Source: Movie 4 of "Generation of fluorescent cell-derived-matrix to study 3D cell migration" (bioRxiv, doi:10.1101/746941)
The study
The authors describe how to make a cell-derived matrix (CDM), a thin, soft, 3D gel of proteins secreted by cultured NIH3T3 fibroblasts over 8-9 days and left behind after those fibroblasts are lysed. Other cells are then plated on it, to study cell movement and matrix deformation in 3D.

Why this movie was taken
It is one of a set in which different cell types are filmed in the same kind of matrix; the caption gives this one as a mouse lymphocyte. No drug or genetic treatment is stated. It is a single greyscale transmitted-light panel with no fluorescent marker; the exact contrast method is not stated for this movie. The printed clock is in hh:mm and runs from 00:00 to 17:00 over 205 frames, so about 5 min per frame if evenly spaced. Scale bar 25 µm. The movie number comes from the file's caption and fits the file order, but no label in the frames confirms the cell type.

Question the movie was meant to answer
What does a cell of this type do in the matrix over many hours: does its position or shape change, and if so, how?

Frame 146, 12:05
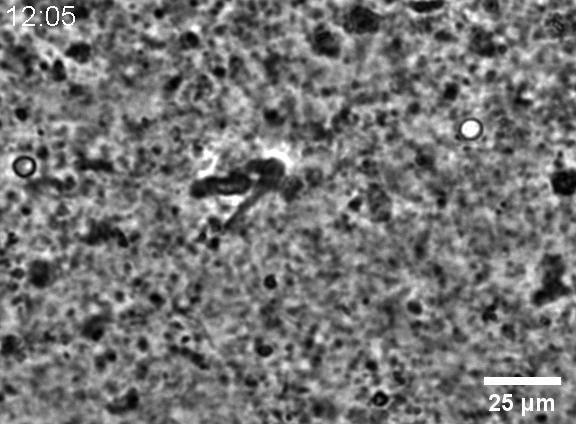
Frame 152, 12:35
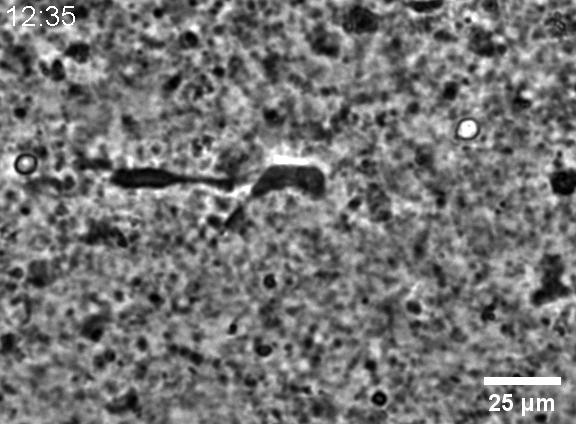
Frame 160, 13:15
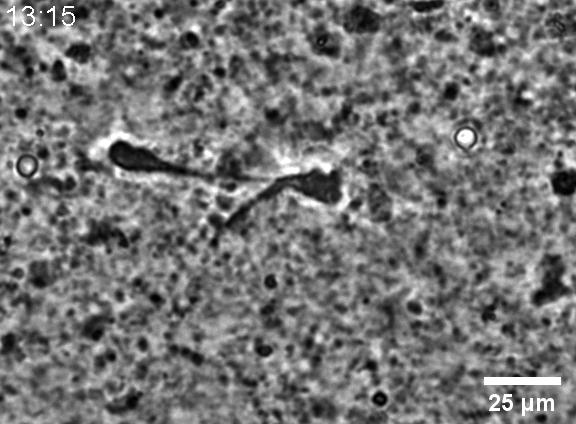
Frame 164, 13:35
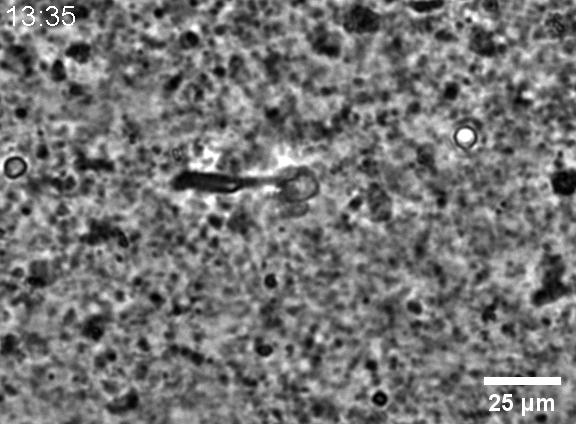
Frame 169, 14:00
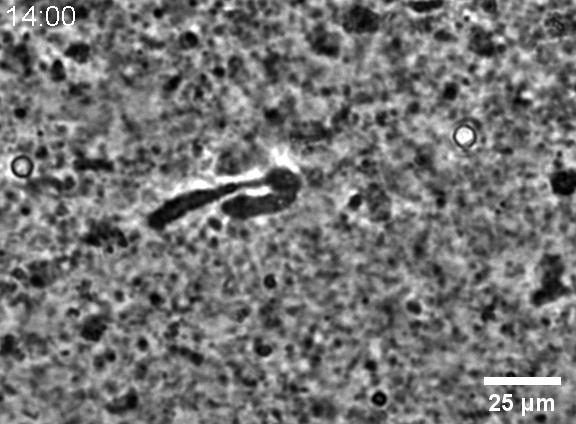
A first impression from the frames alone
A daughter pales into a ring about 13 µm wide and recovers. Seen: after its tail fades midway at 13:25, the dense body becomes a sharply outlined pale ring at 13:35, while the surrounding matrix stays in focus. It shrinks to a bulge beside a denser lobe by 13:40, and a dark, extending body is back by 14:00. Established: ordinary blebs are usually smaller and retract in minutes or less. Inference: a giant bleb, reversible swelling, membrane damage and repair, or the cell lifting out of focus could each explain it.

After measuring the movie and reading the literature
One cell recoils, turns pale and round, re-extends
In one event in one cell, after its trailing process fades, a recently divided cell shortens into a pale, lobed, round shape about 9-10 µm wide for a few frames and then re-extends as a normal dark cell; ordinary recoil, rounding and a change of height would explain it, but height was never measured.

Two limits come first. This is one event in one cell, and height, volume and membrane integrity cannot be tested in a single plane without markers. The one mechanical test possible, recoil of granules at the tail anchor, found nothing above control, without a positive control.

The cell is the right-hand daughter of a division seen at about frames 129-131. By frame 159 it is stretched between a body and a straight tail ending on dark granules. At 162 the tail fades midway, and in the next two frames the front tip pulls back about 14 µm. At 164 no dense body is left, only a pale outlined ring with a faint second lobe. At 165 a smaller ring sits beside a denser lobe; at 166-168 a grey lobed body elongates; by 169 the cell is dark again.

The measurements support a real cellular event. Interior intensity goes from 43 to 147 and back to 55 against a background of 116, while matrix position, focus metric and a static dot stay constant. The ring averages about 9-10 µm, not 13, its centre is brighter than background, and it is clear in only two frames.

The favoured reading, at about 55%, is ordinary: the rear lets go, the cell recoils, rounds and rises partly out of the focal plane, then re-attaches. Its size is near that of a daughter just after division (10.6-11.1 µm), and the sister at 130-139 shows that a cell can be pale-centred over a sharp matrix. Evidence against: 2 of 4 rounded episodes in this movie stay dark, and the sister, shortening at the same time, stayed dark too. So neither rounding nor retraction is enough, and the height change is assumed. A large bleb (33%) fits the ring-plus-lobe at 165 but not the missing dense body at 164. Swelling, damage and a passing body are less likely but not all testable.

The paper says only that lymphocytes integrate and move. Figure 4c uses stills best matching frames 15, 60, 105 and 150, before the event; their spacing implies 3 rather than 5 min per frame, so the episode lasted about 18 or 30 min. Five other movies show no equivalent sequence in the frames viewed, but contain other cell types.

Rounding on adhesion loss with respreading is known (the nearest paper), as are bleb-like protrusions on rounding and small fast T-cell blebs. What is left as new is a single unmarked example. A fast z-stack with a membrane or cortex marker would settle it.

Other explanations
1. Large water-rich bleb(s), alone or with recoil (33%). For: smooth round outline; 7-8 µm ring beside a denser lobe at 165; reincorporated by 168; rounding alone did not make the mother pale. Against: no dense body at 164; centre brighter than background. Published T-cell blebs (Arp3 knockdown) are about 3 µm, 19 s out and 32 s back. Several minutes between frames cannot follow one bleb.
2. Reversible swelling of the whole cell (4%). Against: ring no wider than a rounded daughter. Volume untested.
3. Membrane damage and repair (4%). For: fading after apparent release. Against: recovery of contrast and motility in a few frames. No dye, so untested.
4. Separate floating body passing (3%). Against: the dense cell disappears as the ring appears, and the ring turns into the recovering body through 163-168; two floaters are followed elsewhere and have brighter centres.
5. Stage or focus fault (under 1%): excluded by checks.
6. Overlap or identity swap with the sister (a modifier, not excluded): her process ends on the ring's left edge, and the knob at (285,180) in 168-170 could belong to either cell.

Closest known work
Nearest: PMC10165398 (opened, passages): partial loss of adhesion makes interphase HeLa cells round over about 15 min, and detached cells can respread. Same: adhesion loss, rounding, respreading. Differs: Accutase on 2D, no pale ring, conditions chosen to avoid blebbing; authors call for tests in 3D. Left as new: only one unmarked example in a nominal lymphocyte in cell-derived matrix, with a transient pale look.
PMC4807848 (opened, passages): detached spread cells round in about 30-60 s with bleb-like protrusions of mean radius 0.25 µm. Differs: enzyme detachment, far smaller protrusions.
PMC7028084 (opened, passages): blebs in cytotoxic T cells in 3D collagen after Arp3 knockdown, about 3 µm, 19 s out and 32 s back; none in control cells. Differs: small, fast blebs and knockdown.
PMC3782453 (opened, passages): rounded saltatory migration with blebs in matrigel. Differs: Theileria-transformed macrophages, leading-edge blebs.
PMC9395190 (opened, passages; same group): migration in cell-derived matrix with contraction, detachment and elastic relaxation. Differs: fibroblasts, no pale ring in the passages read.

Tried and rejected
Drift, focus change, brightness change and repeated frames: rejected. Static-object contrast: unchanged. Matrix recoil at the tail anchor: null, about 0.2 µm or less at release, similar to controls; the patch nearer the cells loses correlation (0.6) because cell parts enter it and is unusable. No positive control was run, so the null is weak. Unconstrained ring search: locked on to halos, discarded; hand-seeded fits and profiles used instead. Rounding alone as the cause of pallor: weakened, since the mother at 78-87 and the mitotic cell stay dark. Release alone as the cause: weakened, since the sister shortened at 161-163 and stayed dark. Not testable here: dye entry, volume, true height.

